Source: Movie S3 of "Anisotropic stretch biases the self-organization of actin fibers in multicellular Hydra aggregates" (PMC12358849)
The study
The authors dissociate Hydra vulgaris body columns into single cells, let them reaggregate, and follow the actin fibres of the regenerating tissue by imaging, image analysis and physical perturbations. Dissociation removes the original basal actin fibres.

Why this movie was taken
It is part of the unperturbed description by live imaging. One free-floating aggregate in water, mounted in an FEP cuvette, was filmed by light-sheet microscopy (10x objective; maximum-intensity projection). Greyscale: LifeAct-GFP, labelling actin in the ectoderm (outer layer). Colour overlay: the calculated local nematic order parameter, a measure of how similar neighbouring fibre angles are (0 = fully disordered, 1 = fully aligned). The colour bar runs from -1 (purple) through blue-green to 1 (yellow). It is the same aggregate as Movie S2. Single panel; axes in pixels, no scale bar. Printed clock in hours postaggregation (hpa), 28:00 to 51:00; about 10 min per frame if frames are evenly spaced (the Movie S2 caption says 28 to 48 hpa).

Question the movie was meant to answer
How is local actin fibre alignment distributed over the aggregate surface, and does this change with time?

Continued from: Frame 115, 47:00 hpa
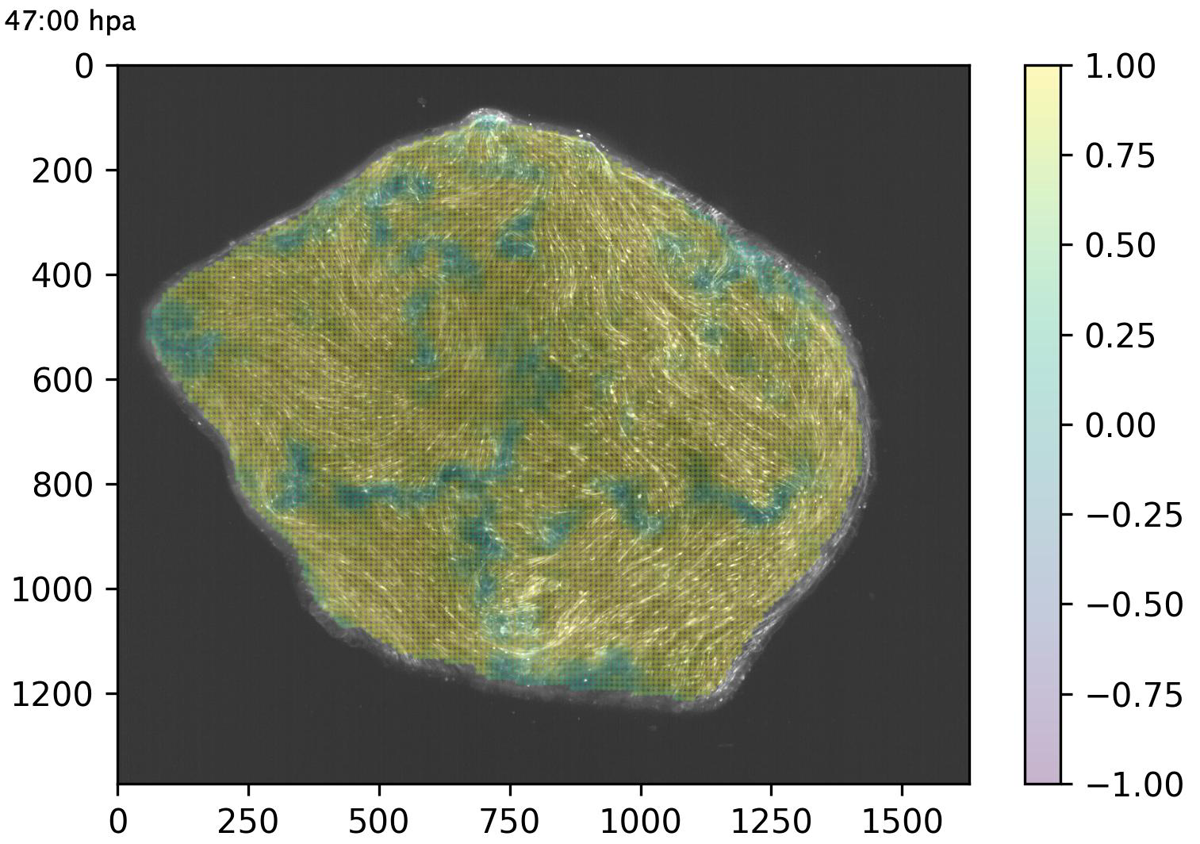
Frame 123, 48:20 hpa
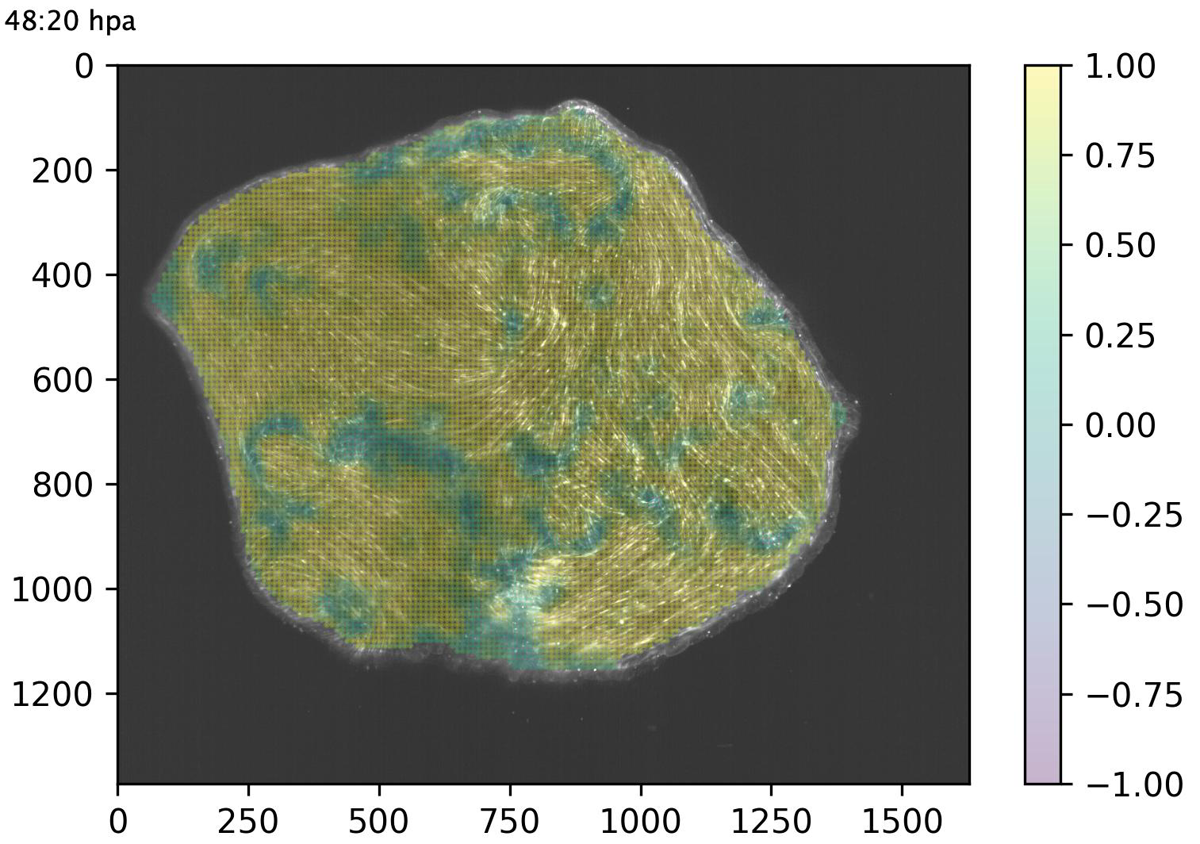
The ectoderm keeps its hard-won fibre map while contraction and rolling move it about. At 47:30 order drops across much of both halves, with LifeAct brighter in parts of the narrower half and dimmer in the broader one, then largely returns within ten minutes, with the second seam and the broader half's line back near their former places. Boundaries that reappear this faithfully probably reflect lasting differences in fibre direction, while the brief losses fit contraction.

The central seam's former upper stretch becomes diffusely disordered around 47:50, where LifeAct is dim, but by 48:10 it largely clears. LifeAct fibres now sweep from the narrower half round into the steep fibres beyond it, supporting a mismatch eased into a bend. At the seam's lower end, bright actin and low order persist, keeping a defect plausible.

The fastest change comes after 48:10: the upper pole and the bend shift toward the broader half, the narrower end broadens, and the second seam blurs. The earlier lower corner had already rounded off. Since 47:00, the fibre-free gap has moved more than 0.1 mm toward the broader end and the lower side relative to the outline, so rolling contributes. With contraction probable too, my reopened case for outgrowth at the narrower end looks weaker.

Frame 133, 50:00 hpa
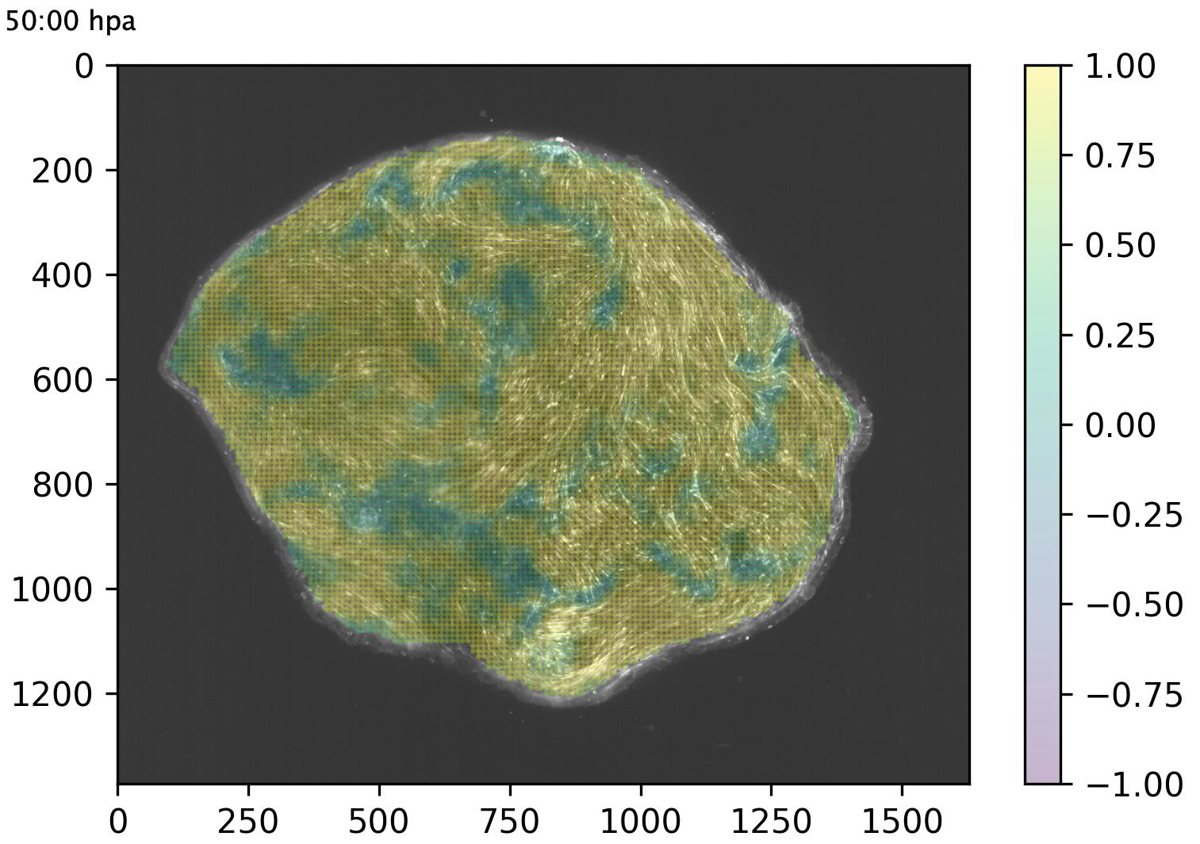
The ectoderm is probably contracting and relaxing repeatedly without erasing its fibre map. The narrower end shortens and swings toward the lower side by 48:50, returns by 49:10, then slowly swings back by 50:00. Order along the second seam follows: it turns diffuse at 48:50, sharpens into a line by 49:10, and blurs again at 50:00. The largest drop comes at 49:50, when order falls over the upper part of the narrower half, where LifeAct is dim and fibres look smeared; most of it is back ten minutes later. These reversals argue further against steady outgrowth, though tilting could contribute.

Two patches of disorder outlast these movements. One, just inside the narrower end's tip, changes in size but never closes. The other returns by 48:30 inside the bend where the central seam's upper stretch used to lie, and persists to 50:00, so the clearing at 48:10 was brief. LifeAct fibres still sweep around its lower side, so the mismatch may have condensed into a defect rather than relaxed away.

At the lower pole, tissue bulges around the bright actin late in the interval, with fibres curving along the bulge's edge, possibly a local contraction.

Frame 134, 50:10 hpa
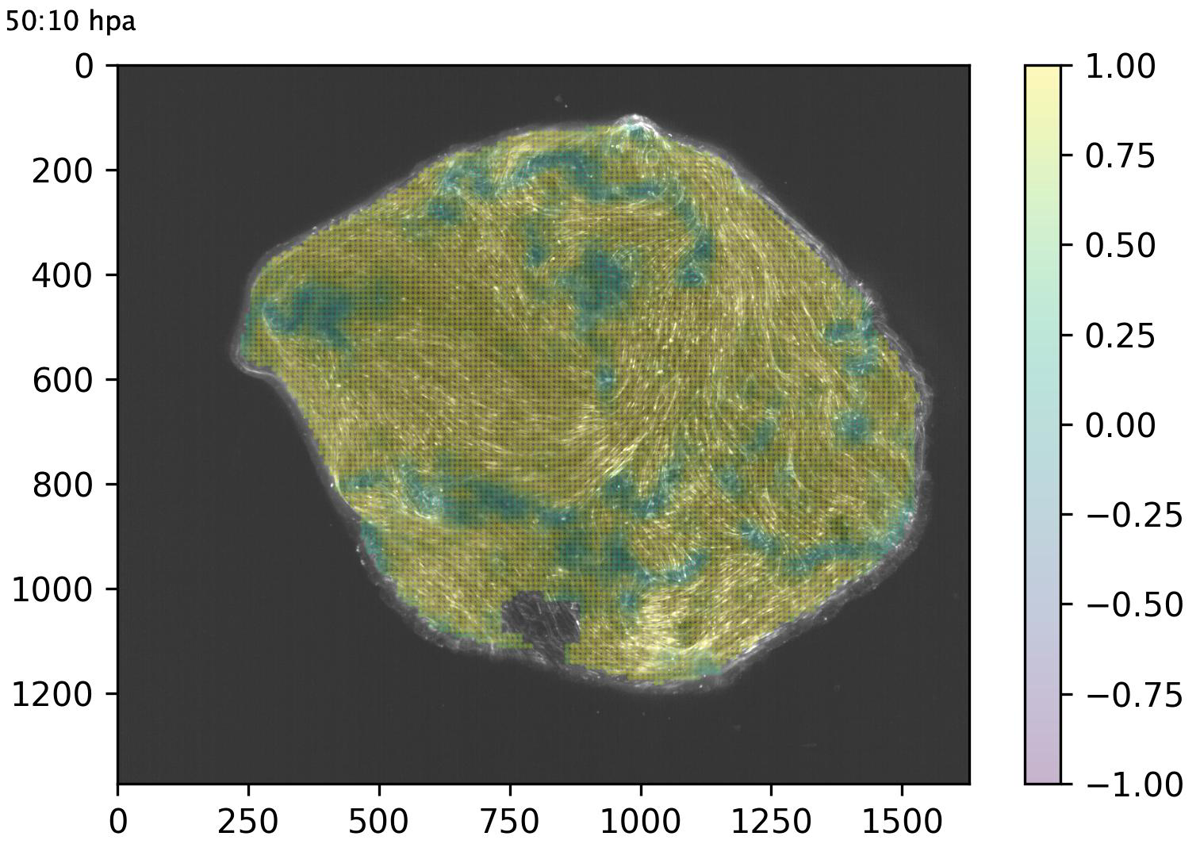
The ectoderm rides through another abrupt movement with its fibre map intact, as expected if existing muscle fibres contract or relax rather than being rebuilt. Within ten minutes the narrower end becomes blunter and the bulges at the lower pole and on the broader end's flank flatten, while a small peak forms at the upper pole. The visible area hardly changes, so this is reshaping rather than swelling. The whole aggregate also drifts, and its surface features shift slightly more than its outline, so some rolling probably contributes.

Diffuse disorder around the second seam condenses into a narrow band, and LifeAct shows clearer parallel fibres above it. The patches inside the bend and near the narrower tip persist, strengthening the case for lasting mismatches. The lower bulge was therefore transient.

A new unscored patch near the lower pole still contains fibres, so it is probably a gap in the analysis, perhaps from dim signal, rather than a wound.

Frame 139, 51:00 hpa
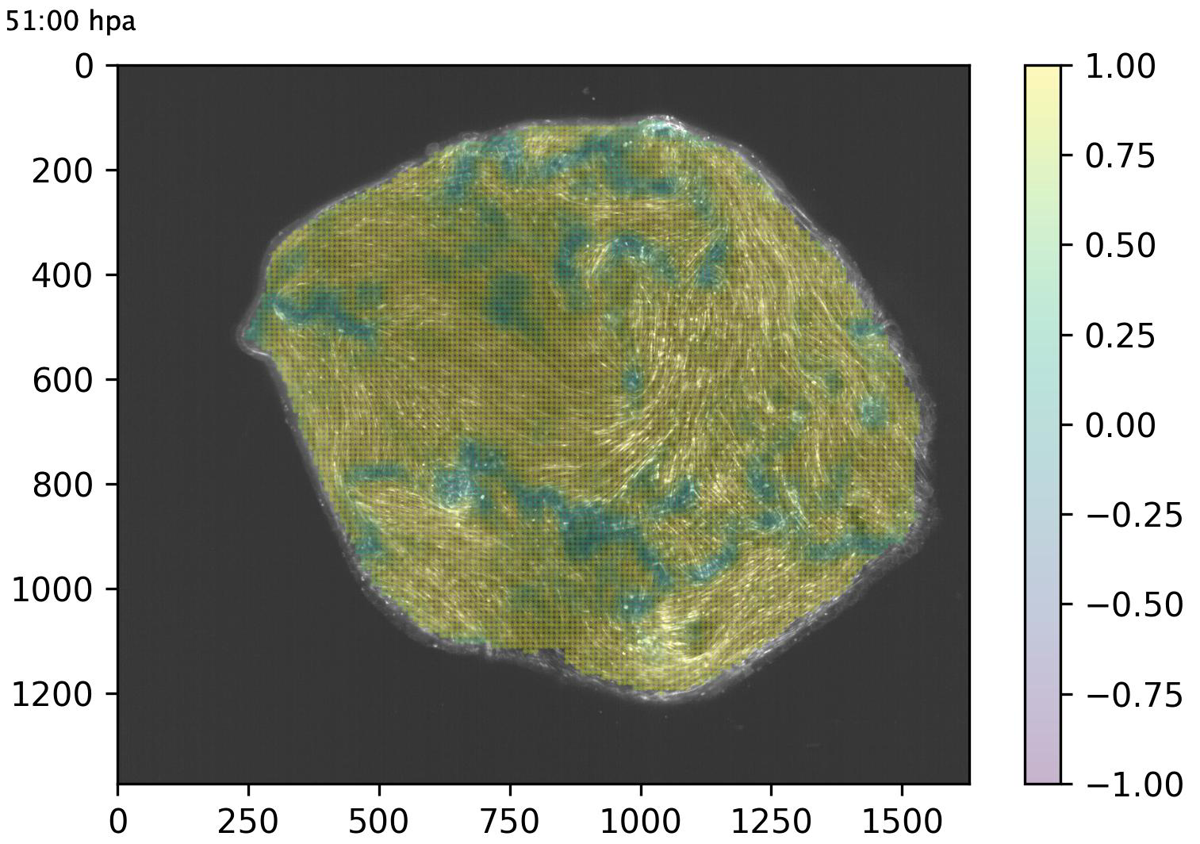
The ectoderm's muscle cells probably contract once more, and the fibre map again survives. At 50:30 the broader end's flank is pulled into two corners, actin brightens at a pointed lower pole, and order drops across the upper part of the narrower half, where LifeAct dims; most of that order returns by 50:40. The lower bulge I called transient therefore recurs. The unscored patch is scored again by 50:20, supporting an analysis gap rather than a wound.

The conflicts that remain become sharper. Disorder near the narrower tip thins to a line, and the second seam becomes better defined, with a small, bright spot of disorder beside it that may be a defect. Inside the bend, the patch opens after 50:40 into an arc bordering newly aligned fibres, so it was less fixed than I suggested.

Since 28 hpa, local patches have grown into broad domains separated by narrow boundaries and spots. Fibres on the visible face have also become more biased toward one direction, but the bias is weak, and there is no single shared axis or visible head structure.

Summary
Ectodermal cells in this Hydra aggregate rebuild an ordered actin fibre layer after dissociation removed the old one. Each cell's basal bundle is contractile, and cells probably align with neighbours through junctions and shared tension. At 28:00, LifeAct shows short fibres and small aligned patches mixed with disorder. By 31:00 the patches are joining, and by 37:00 broad domains cover most of the visible surface, separated by narrow seams. Some islands of disorder disappear by 40:00, but seams between differently directed domains last for hours. The central seam survives until about 46:10, then its upper stretch gives way to a bend by 47:00, although disorder reappears inside that bend later.

The projected area grows steadily from about 0.64 to 0.95 mm² by 47:00, probably as the cavity takes in fluid, then levels off. From about 30:00 to the end, order repeatedly drops for a frame or two and returns. From about 40:00 the outline also changes strongly, probably through muscle contraction, and a fibre-free gap moving relative to the outline points to slow rolling. The main fibre pattern survives. No single shared axis or head structures are visible at 51:00.

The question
The movie answers clearly for local alignment on the visible side. Alignment is uneven, and its distribution changes with time. At 28:00, high and low order form a fine mosaic, each covering about half the face. By 37:00 low order has shrunk to about a fifth, concentrated in seams, spots and a few patches, and from 44:00 it stays near a tenth. Individual seams meanwhile shorten, move or reform. Most of the rise happens before 37:00; later change is mainly rearrangement, and single frames can be misleading, as at 34:00.

The answer is partial for the whole aggregate: the far side is unseen, rolling changes which face is viewed, and projection distorts the edges. High local order does not show a common direction; overall directional bias rises late but stays weak. One aggregate cannot show how typical this is.

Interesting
1. Order falls and usually returns within 10 to 20 minutes, for example near 34:00, 43:10, 47:30 and 49:50, with seams reappearing near their former places. LifeAct blurs and dims or brightens in the affected tissue. Contraction with local stretching is probable (moderate confidence); movement during the scan could also lower the score. Faster imaging with calcium reporting and surface tracking, with and without myosin inhibition, would test this.

2. The central seam's upper stretch becomes a bend between 46:10 and 47:00, and a disordered patch later sits inside it. A boundary may relax by cells turning gradually, leaving a defect (low to moderate confidence). Mapping fibre angles and winding numbers on the three-dimensional surface, while tracking cells, would separate turning from rearrangement and rolling.

3. The narrower end draws out and keeps disorder near its tip from 44:00 to 51:00, despite swinging back and forth. In regenerating Hydra fragments, defects mark future head and foot sites, and contractions stretch tissue there (PMC11925399), so this could be a forming pole (low confidence). A Wnt3 reporter and filming until tentacles or a foot appear would test it.

